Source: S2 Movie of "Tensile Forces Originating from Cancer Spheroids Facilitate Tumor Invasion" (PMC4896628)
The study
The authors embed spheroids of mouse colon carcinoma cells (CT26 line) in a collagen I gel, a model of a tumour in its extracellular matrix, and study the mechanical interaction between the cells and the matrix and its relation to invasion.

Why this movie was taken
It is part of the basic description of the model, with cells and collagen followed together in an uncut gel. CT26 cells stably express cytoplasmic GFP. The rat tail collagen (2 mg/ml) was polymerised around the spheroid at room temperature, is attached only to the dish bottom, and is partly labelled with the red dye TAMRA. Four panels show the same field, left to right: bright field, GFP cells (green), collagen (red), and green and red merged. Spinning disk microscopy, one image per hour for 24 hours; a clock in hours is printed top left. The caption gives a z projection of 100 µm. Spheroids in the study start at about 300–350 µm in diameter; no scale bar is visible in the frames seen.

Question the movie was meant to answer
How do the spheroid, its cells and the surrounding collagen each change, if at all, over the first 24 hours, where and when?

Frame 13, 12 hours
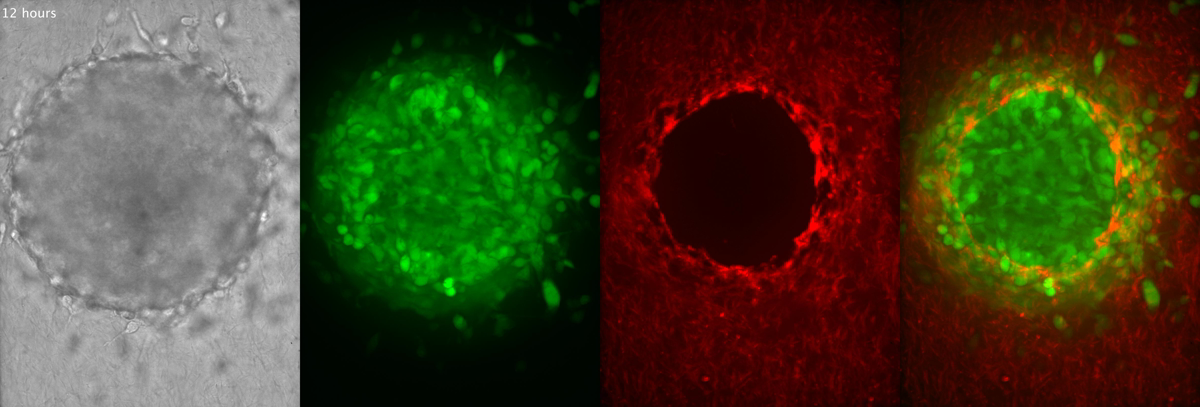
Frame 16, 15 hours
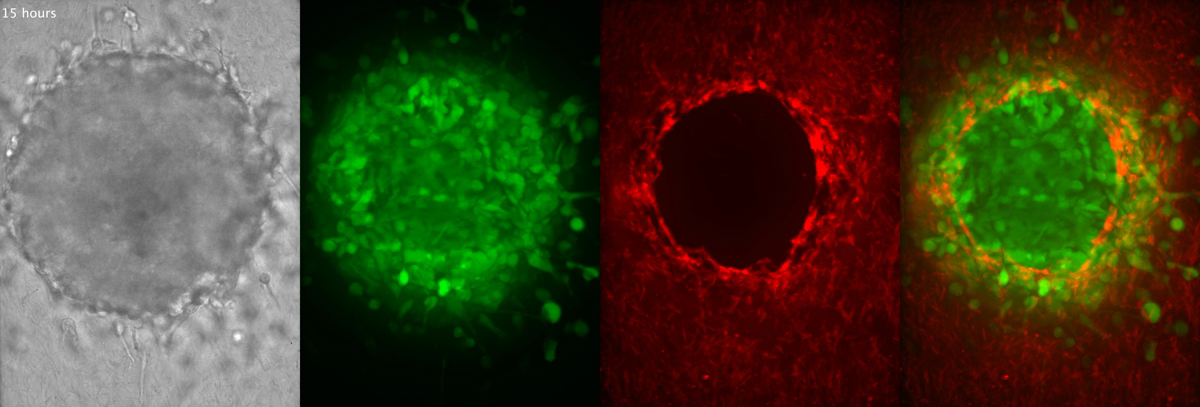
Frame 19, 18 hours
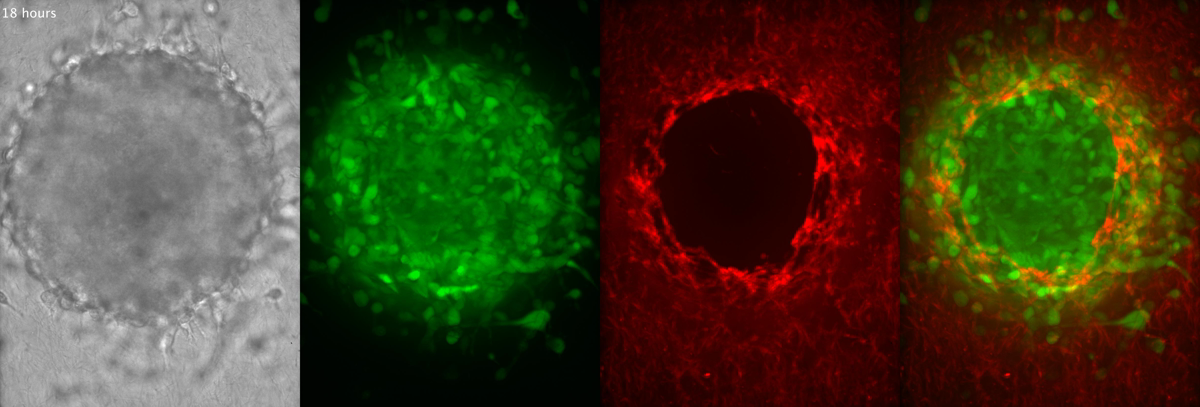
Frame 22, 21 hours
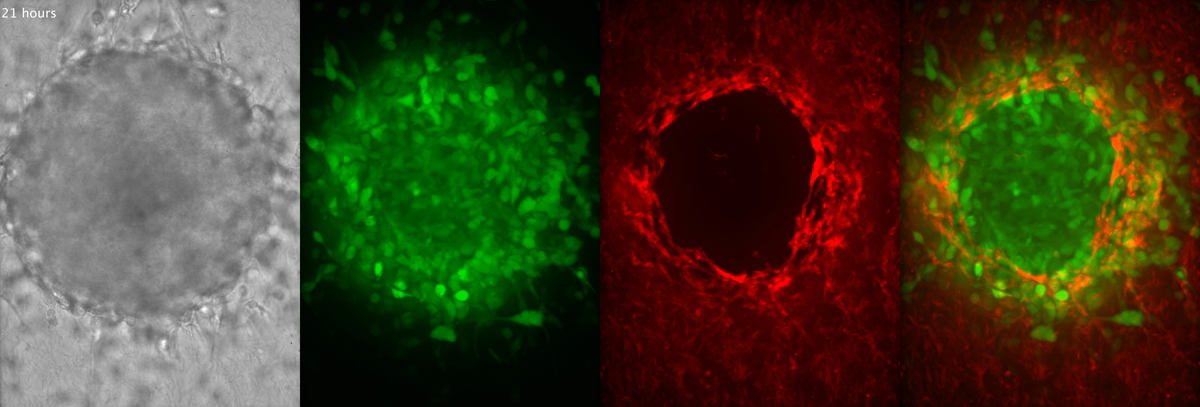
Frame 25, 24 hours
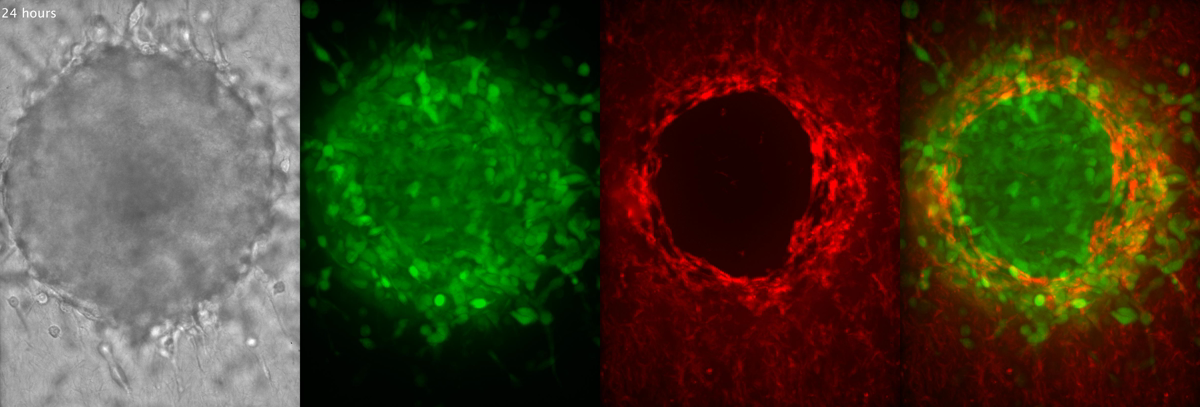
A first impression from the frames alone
Core cells stop rearranging while rim cells stay motile. Seen: over the first 6 hours the pattern of bright cells over the core is so different from one hour to the next that few cells can be followed. From about 13 hours, two neighbouring bright spots below the middle of the core seem to keep the same spacing and nearly the same place to 24 hours. A thin bright tick beneath them stays put from 17 to 24 hours. Meanwhile rim cells and invaders change shape and place every hour. Established: spheroids of other carcinoma lines can combine a jammed, solid-like core with a fluid rim. Inference: this core may pass from fluid to arrested during the same hours in which collagen condenses around it, through crowding, confinement by the shell, low oxygen, loss of viability or spreading on a surface. Falling core contrast could hide some motion, but does not explain fixed landmarks. The notes describe only rim cells and invaders, so this change in the core is unreported there.

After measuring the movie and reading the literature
Cells in tumour-ball centre gradually stop rearranging
In one filmed ball of mouse colon cancer cells set in collagen, the cells seen over the centre reshuffled every hour at first but changed little from hour to hour after about half a day, and the slowing spread outward, though whether the cells themselves stopped or the camera came to see deeper ones is untested.

First, what is missing: there are no nuclear tracks, z-stacks or viability, oxygen or blocked-contraction data. What follows is about how long the visible pattern lasts in one spheroid, not about proven cell arrest.

The first reader was right that the middle quietens. Early on, the GFP pattern there changes so much that neighbouring frames match poorly; later, hour-to-hour correlation within 20 px of the centre rises from about 0.4-0.6 to 0.9 or more, against a mirrored null of 0.22. Among patches of equal contrast in the inner 25 px, 27% of 82 match well early and all 84 late; near the edge the figures are 30% of 762 and 44% of 1047. Patches overlap, so these are not independent cells. The two spots and the tick all persist, 3 of 3, but were hand-picked. Frozen compression blocks, camera pattern and lost contrast do not explain it.

Several results narrow the claim. The slowing is gradual: about 7 h at the centre, 12 h half-way, 21 h near the rim. The rim slows too. Over 12 h the core pattern correlates at only 0.32, and the spots move from 16 to 24 px apart. At the very centre the 6-h correlation falls back late. 'Slow creep' is fairer than 'stops'.

Cut-gel movie S7 shows the same inner-first trend, 1 of 2 movies opened, but its core is dim and its late pattern partly fixed, so it is weak support.

The cause is untested. Likeliest is the ordinary development of a deprived, dimming core, which the paper calls necrotic, helped by crowding; core GFP falls strongly. Against this, the centre quietens by 7-8 h, early for a necrotic core. Jamming of live cells is a serious rival: compression slows CT26 aggregates, and collagen brightens around the spheroid over the same hours. A changed view is another: fibres and bright cells over the core vanish early, so deeper cells may come into sight. The dark disc hardly grows after 8 h while slowing continues, so this need not explain everything, but it overlaps the first and strongest rise.

Fig 2B, a kymograph of this movie, already shows late vertical streaks in the core; the text I read does not discuss them. The nearest paper, PMC8564056, describes slow cores emerging over days in MCF-10A spheroids. What remains is the hourly inner-to-outer timing in one CT26 spheroid. The decisive test is 3D nuclear tracking with viability and hypoxia reporters, with and without blocked contraction.

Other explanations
1. Change of what is viewed (about 28%, may also contribute to the others): a maximum projection shows the brightest layer. Fibres and bright cells cover the core at 0 h; most fibres have gone by 1-3 h; the hole grows 67 -> 78 px by 8 h, so the view may pass from a lively surface layer to always-slow deeper cells. FOR: this is just when the centre's correlation rises most; stack is finite (100 um in caption, 40 um in text). AGAINST: hole radius stays 77-81 px after 8 h while slowing goes on outward to 21 h. Untestable without z-data.
2. Jamming or compression of live cells (about 22%). FOR: in CT26 aggregates global compression halves mean internal motility; collagen ring signal rises 72 -> 108 over 0-15 h. AGAINST: timing only; centre slows when the ring is about half-way up; S7 slows although its gel is cut on one side.
3. Spreading or sticking on the coated glass (about 4%): S1 Fig sketches the spheroid inside the gel; settling not excluded.
4. Codec, camera pattern or contrast loss as the whole cause in S2 (about 1%): contradicted by checks.

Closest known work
NEAREST: PMC8564056 (opened, passages). MCF-10A spheroids go from homogeneous motion (days 3-5) to a slow, caged core with mobile periphery (days 7-10), n = 5 each. Same: a slow core that emerges with time. Different: cell line, days not hours, no hourly outward course in the passages read. It also cuts the other way: MDA-MB-231 spheroids in 2 mg/ml collagen stay nearly homogeneous.
PMC4791242 (opened, passages): HT1080 spheroids in collagen, slow unpolarised core, fast persistent periphery, tracked core cells judged alive. Different: line, days, radial speed rises with time.
PMC8064752 (opened, passages): CT26, the same line; global osmotic compression cuts mean internal motility by 50%. Different: imposed pressure and averaged light scattering.
PMC11665421 (opened, passages): spheroid states classed by invasion shape; no core tracking seen.
PMC5290143 (abstract only): pressure rises towards the core under compression.
LEFT AS NEW: only the hourly inner-to-outer timing in one CT26 spheroid.

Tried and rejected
Stage drift: collagen strip moves 0-2 px per hour. Codec freezing: none. The merged panel gives the same curve but correlates 1.00 with the green panel, so it is no independent check. Contrast loss: simulated, early correlation unchanged; extra blur adds about 0.06-0.09. Camera pattern: landmarks drift in S2; in S7 late frames carry a pattern (correlation up to 0.61), subtracted before use, though it may include real static cells. First left-spot track began at a wrong point and was replaced; tracking back to 5-6 h follows local maxima and is insecure. First drift script failed. Not run: separate drift-subtracted displacement field, blind landmark choice, any z test (no z-data). Shell-caused arrest could not be tested: no movie with contraction blocked.

